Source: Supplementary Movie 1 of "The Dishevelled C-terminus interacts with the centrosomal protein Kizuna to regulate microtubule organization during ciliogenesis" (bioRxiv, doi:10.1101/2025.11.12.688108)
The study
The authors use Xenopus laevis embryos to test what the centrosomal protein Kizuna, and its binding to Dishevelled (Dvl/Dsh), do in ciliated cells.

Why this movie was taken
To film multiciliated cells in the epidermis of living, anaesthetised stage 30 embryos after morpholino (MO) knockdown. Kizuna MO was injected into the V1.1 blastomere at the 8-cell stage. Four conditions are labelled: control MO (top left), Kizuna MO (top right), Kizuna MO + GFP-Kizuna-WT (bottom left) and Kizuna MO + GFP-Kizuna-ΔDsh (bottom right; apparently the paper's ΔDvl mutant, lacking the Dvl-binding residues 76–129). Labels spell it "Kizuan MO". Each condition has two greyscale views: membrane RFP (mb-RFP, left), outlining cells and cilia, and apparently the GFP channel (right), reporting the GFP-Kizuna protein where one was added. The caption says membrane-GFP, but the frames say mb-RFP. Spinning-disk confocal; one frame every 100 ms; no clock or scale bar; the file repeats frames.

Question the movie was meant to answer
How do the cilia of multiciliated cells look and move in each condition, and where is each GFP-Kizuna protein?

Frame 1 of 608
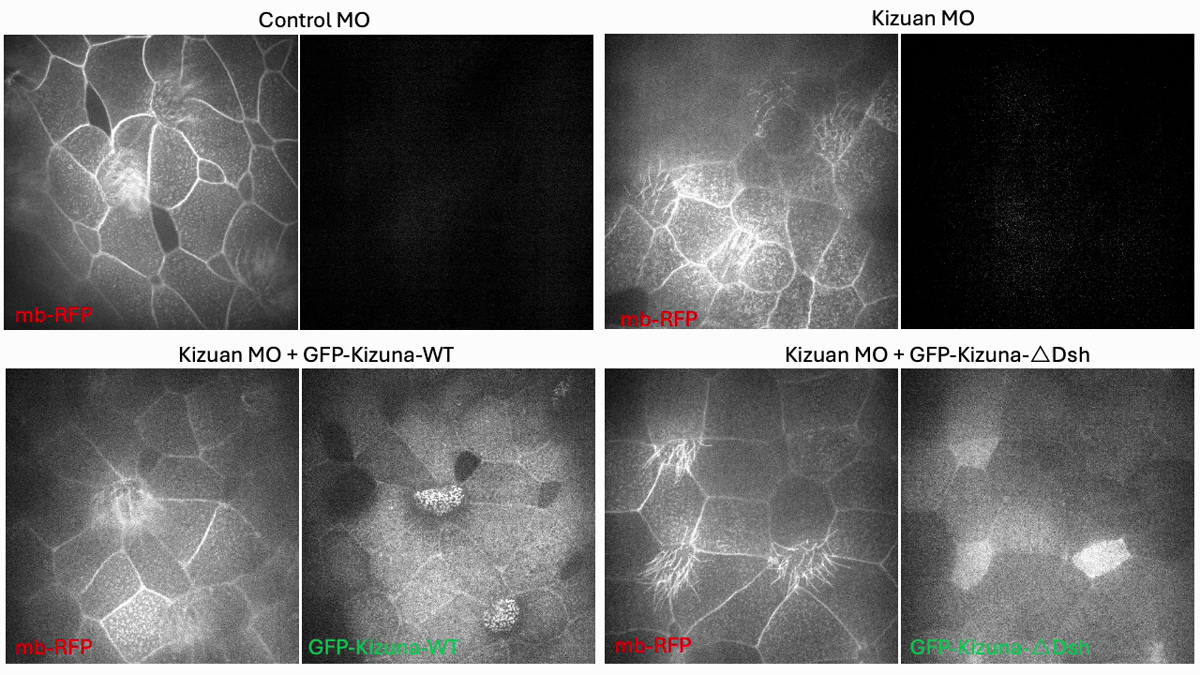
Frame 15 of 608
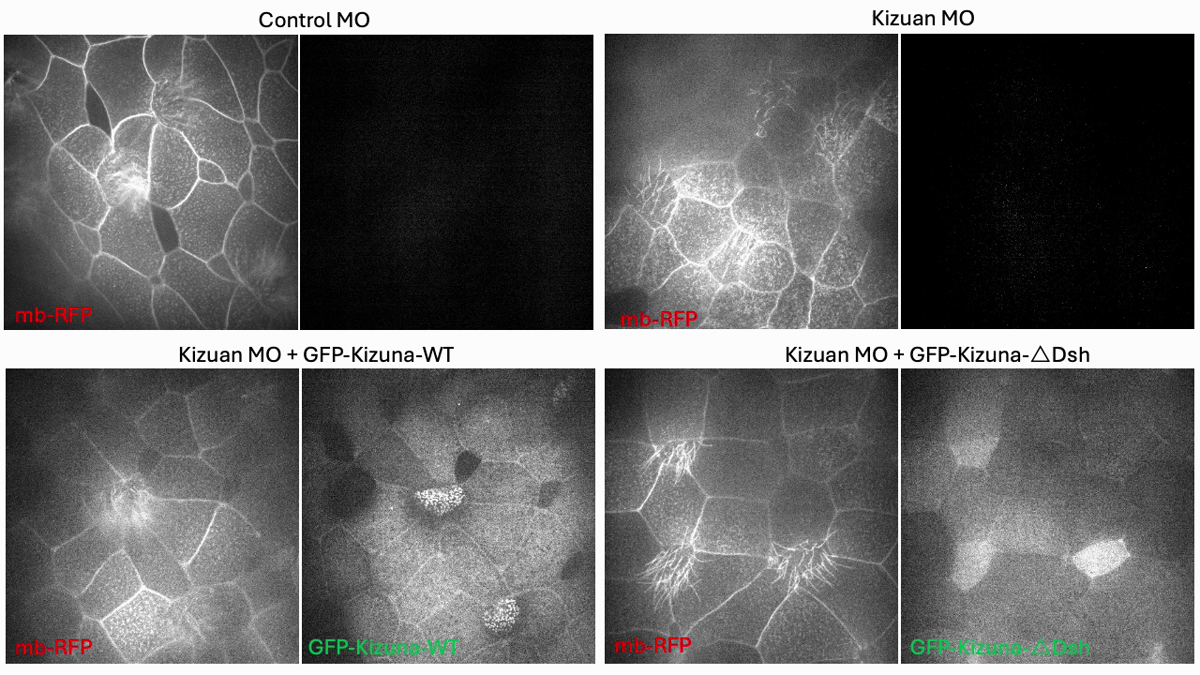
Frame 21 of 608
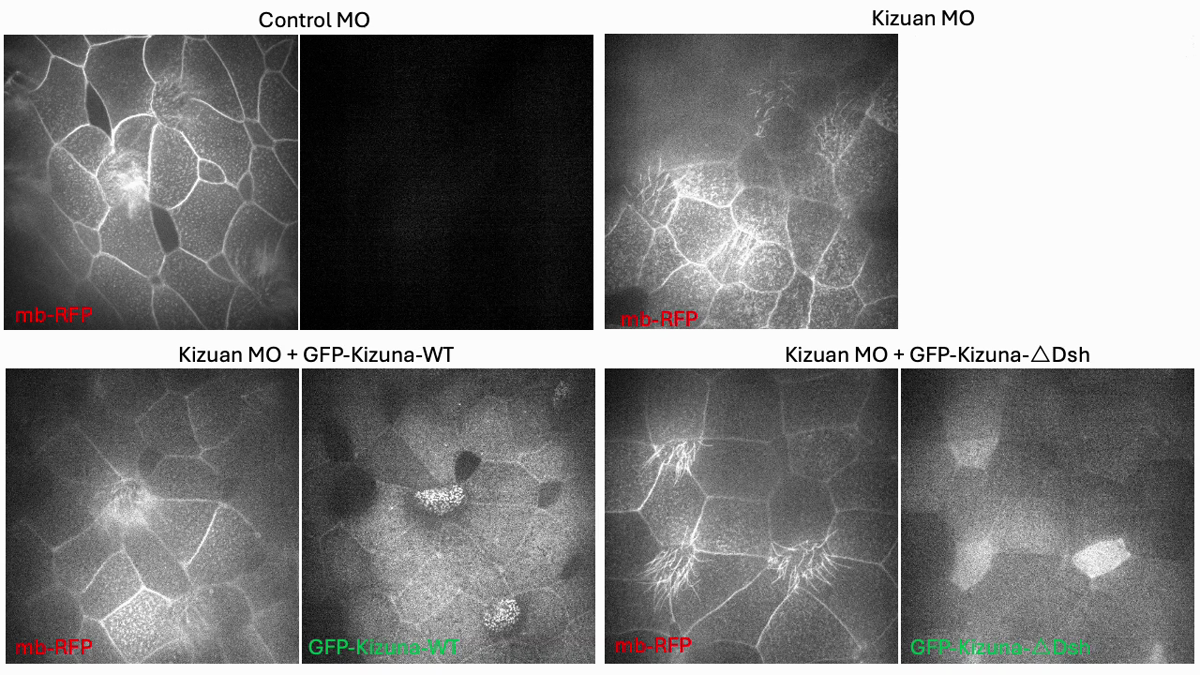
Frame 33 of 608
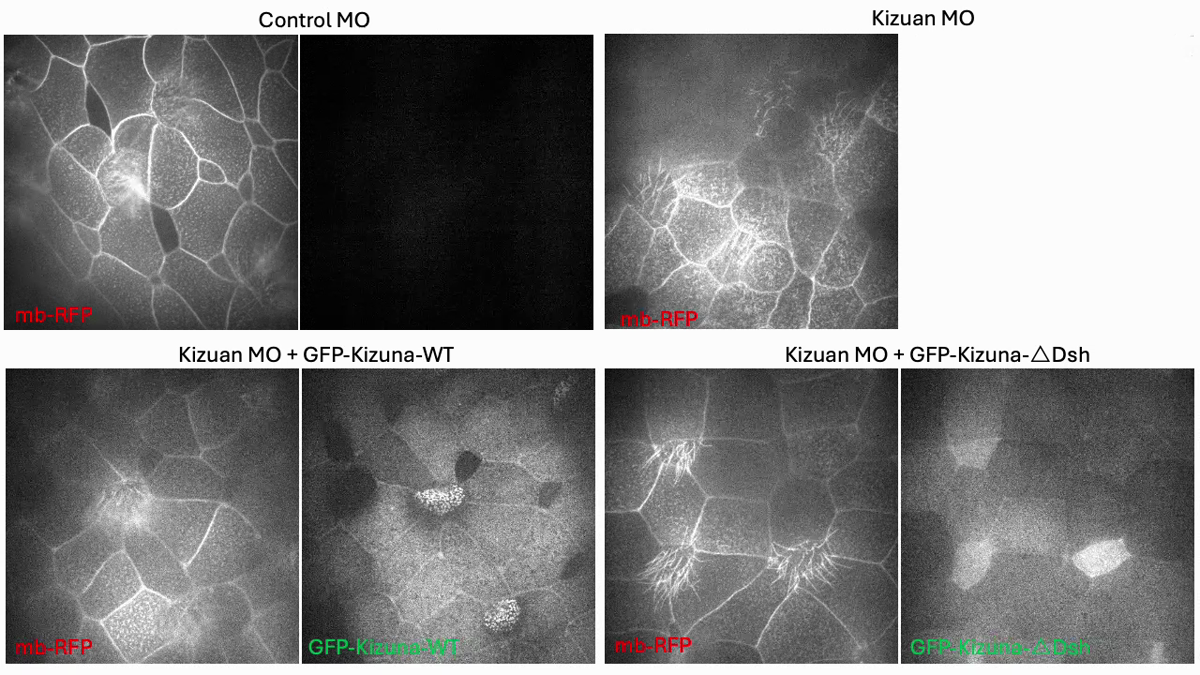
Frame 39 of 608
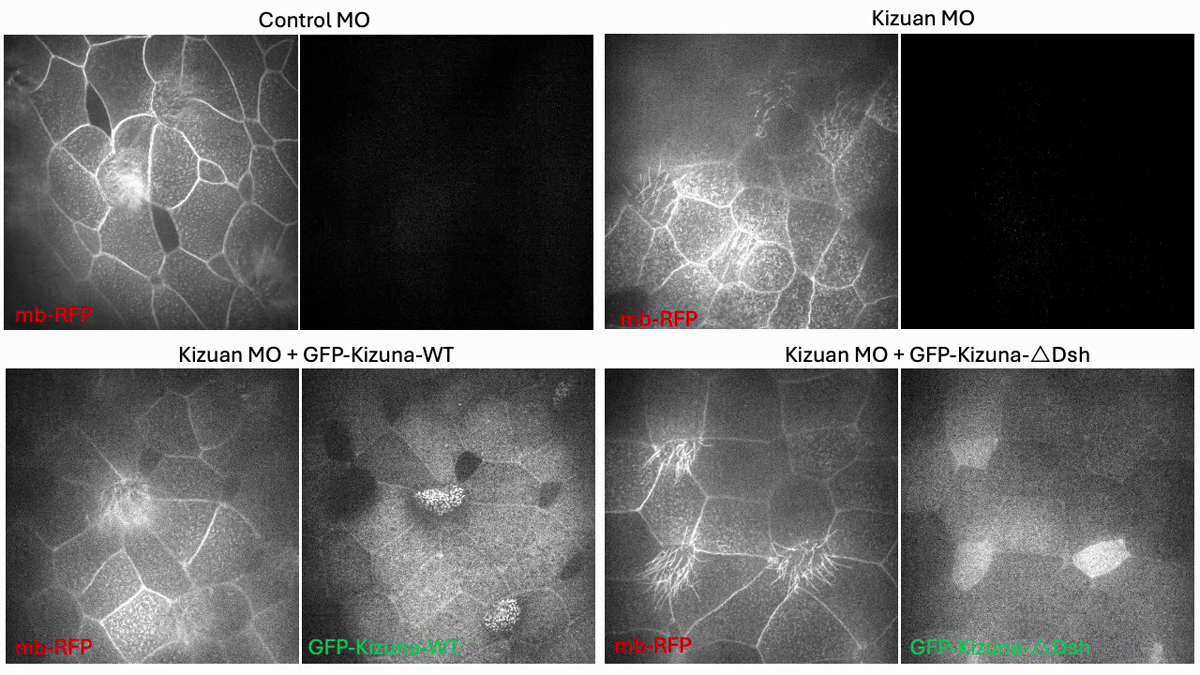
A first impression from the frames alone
GFP-Kizuna-ΔDsh is abundant in ciliated cells but never forms the apical puncta seen with WT. Seen: WT forms dense puncta in cells whose cilia move. ΔDsh fills three cells almost evenly while their cilia stay still, and even the brightest ΔDsh cell shows no obvious puncta or restored movement. Inference: residues 76–129 may recruit or retain Kizuna at basal bodies. A bright diffuse pool could also hide weak puncta, or the basal bodies could lie outside the focal plane.

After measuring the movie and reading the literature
Mutant Kizuna stays diffuse in cells with still cilia
In one filmed patch of frog skin, Kizuna lacking its Dishevelled-binding stretch spread evenly through all three ciliated cells and their cilia did not beat, while normal Kizuna formed dots in three of three cells with moving cilia; the source paper already reports this failure to localise.

Each cilium of a multiciliated cell grows from a basal body. Kizuna, a centrosomal protein, binds the tail of Dishevelled through residues 76-129. The first reader noticed that GFP-Kizuna lacking that stretch (ΔDsh) fills ciliated cells without forming dots.

What cannot be tested here comes first. The movie has no basal body marker, z-stack, matched expression or point mutant, and shows one field per condition. It can show a distribution, not its cause.

The observation holds for every cell counted. Dot contrast was 0.10-0.11 in 3 of 3 wild-type cells and 0.023-0.028 in 3 of 3 mutant cells, within the range of goblet-cell texture. Spots above 12% contrast numbered 33, 21 and 8 against 0, 0 and 0, and contrast was steady through the film. Cilia moved above background in 3 of 3 wild-type and 2 of 2 control tufts measured, but in 0 of 3 mutant-rescue and 0 of 4 morphant tufts. The mutant protein is not scarce: its cells are 1.4-1.7 times brighter than their surroundings.

Some measurements cut the other way. Wild-type tufts moved less above background (1.35-1.99 times) than controls (3.7-4.8), so full rescue is not shown. Mutant cells hold a few weak spots above 6%, mostly at the rim. Dots at 10% of wild-type strength would be missed, whereas 20% would be seen. 'Never' should read 'no accumulation above roughly a fifth of wild type'. Focus is not the cause: enough blur to hide wild-type dots would widen junctions to 6-7 pixels or more, but mutant-field junctions are 2.5 pixels, as sharp as wild type.

The inference that this region recruits or retains Kizuna is supported mainly by the paper's figures. Fig 3c shows diffuse mutant protein in a cell whose Centrin- and Clamp-marked basal bodies are plainly present. Fig 1b shows diffuse mutant protein while Dishevelled's C-terminus remains punctate.

The paper states the finding: the mutant 'failed to localize to basal bodies' and did not rescue cilia. I viewed all ten figures. The text does not describe this movie's mutant GFP panel or plot dots or beating. What remains is a small live replicate. Earlier work placed KIZ at basal bodies without mapping this region.

Cause stays open: a 54-residue deletion might damage a targeting site unrelated to Dishevelled, or folding, although the protein appears on blots. A point mutant, or intact Kizuna in Dishevelled-depleted cells, would decide it; I found neither. The finding is real, ordinary for this paper, and already reported, so I score it low.

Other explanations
1. Out of focal plane in the ΔDsh field. For: a single plane. Against: GFP junctions 2.5 px vs 3.0 px in WT, while the required blur gives 6-7 px or more. 0.04.
2. Weak puncta hidden by a bright diffuse pool. For: cells 1.4-1.7x their surroundings, some spots above 6%. Against: 0 of 3 cells have a spot above 12%; 20% of WT contrast would be seen. Some residual binding 0.25; it would narrow 'never' to 'mostly not'.
3. Basal bodies absent or undocked. Against: marked apical basal bodies in a ΔDsh-rescue cell (Fig 3c) and in morphants (Fig S3c); not tested in the movie's own cells. 0.03.
4. The deletion misfolds Kizuna or removes a Dishevelled-independent targeting site. For: 54 residues removed, no point mutant. Against: protein is present on blots (Figs 1d, 4c), which shows stability, not folding. Not excluded, about 0.35 in total.
5. Reversed order: faulty cilia make Kizuna leave. Against: Fig 1b, with no MO labelled, also has diffuse ΔDsh, though that cell's cilia also look altered. 0.05.
6. Display scaling or saturation. Against: ratio measures, at most 0.09% saturated. 0.02.

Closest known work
Nearest: the source preprint 10.1101/2025.11.12.688108 (opened): same mutant, cell type and conclusion. Left as new: only live, per-cell numbers pairing GFP distribution with beating, in 3 + 3 cells.
PMC5664127 (opened at passages): KIZ at the basal body of fibroblast cilia and PLK1S1 at the photoreceptor connecting cilium; same protein and site, but no Dishevelled, deletion mapping or multiciliated cells. 
PMC11535434 (opened at passages): Pa2G4 knockdown in Xenopus MCCs impairs beating; a different protein.
PMC4221739 (abstract only): Flattop and Dvl2 near basal bodies.
PMC11202946 (abstract only): KIZ p.R76*, p.R83* in retinitis pigmentosa; no localisation in the abstract.
Park et al. 2008, PMC2771675 (Dishevelled in basal body docking): tried, not in the open collection, so not read.

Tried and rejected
Looped frames: rejected for the rescue panels; Control MO frames correlate highly (884 pairs above 0.6), probably drift plus strong static signal. Defocus and saturation: rejected. Late loss or gain of puncta: none, early and late agree. ΔDsh texture as hidden puncta: largely rejected, since goblet areas show similar reproducible texture. A step-edge focus comparison failed and was replaced by junction width. A first per-cell motion run crashed and was redone. Movie 2 motion did not cleanly separate conditions by my measure; no claim is made from it. Beat frequency not estimated: 100 ms sampling may alias it.

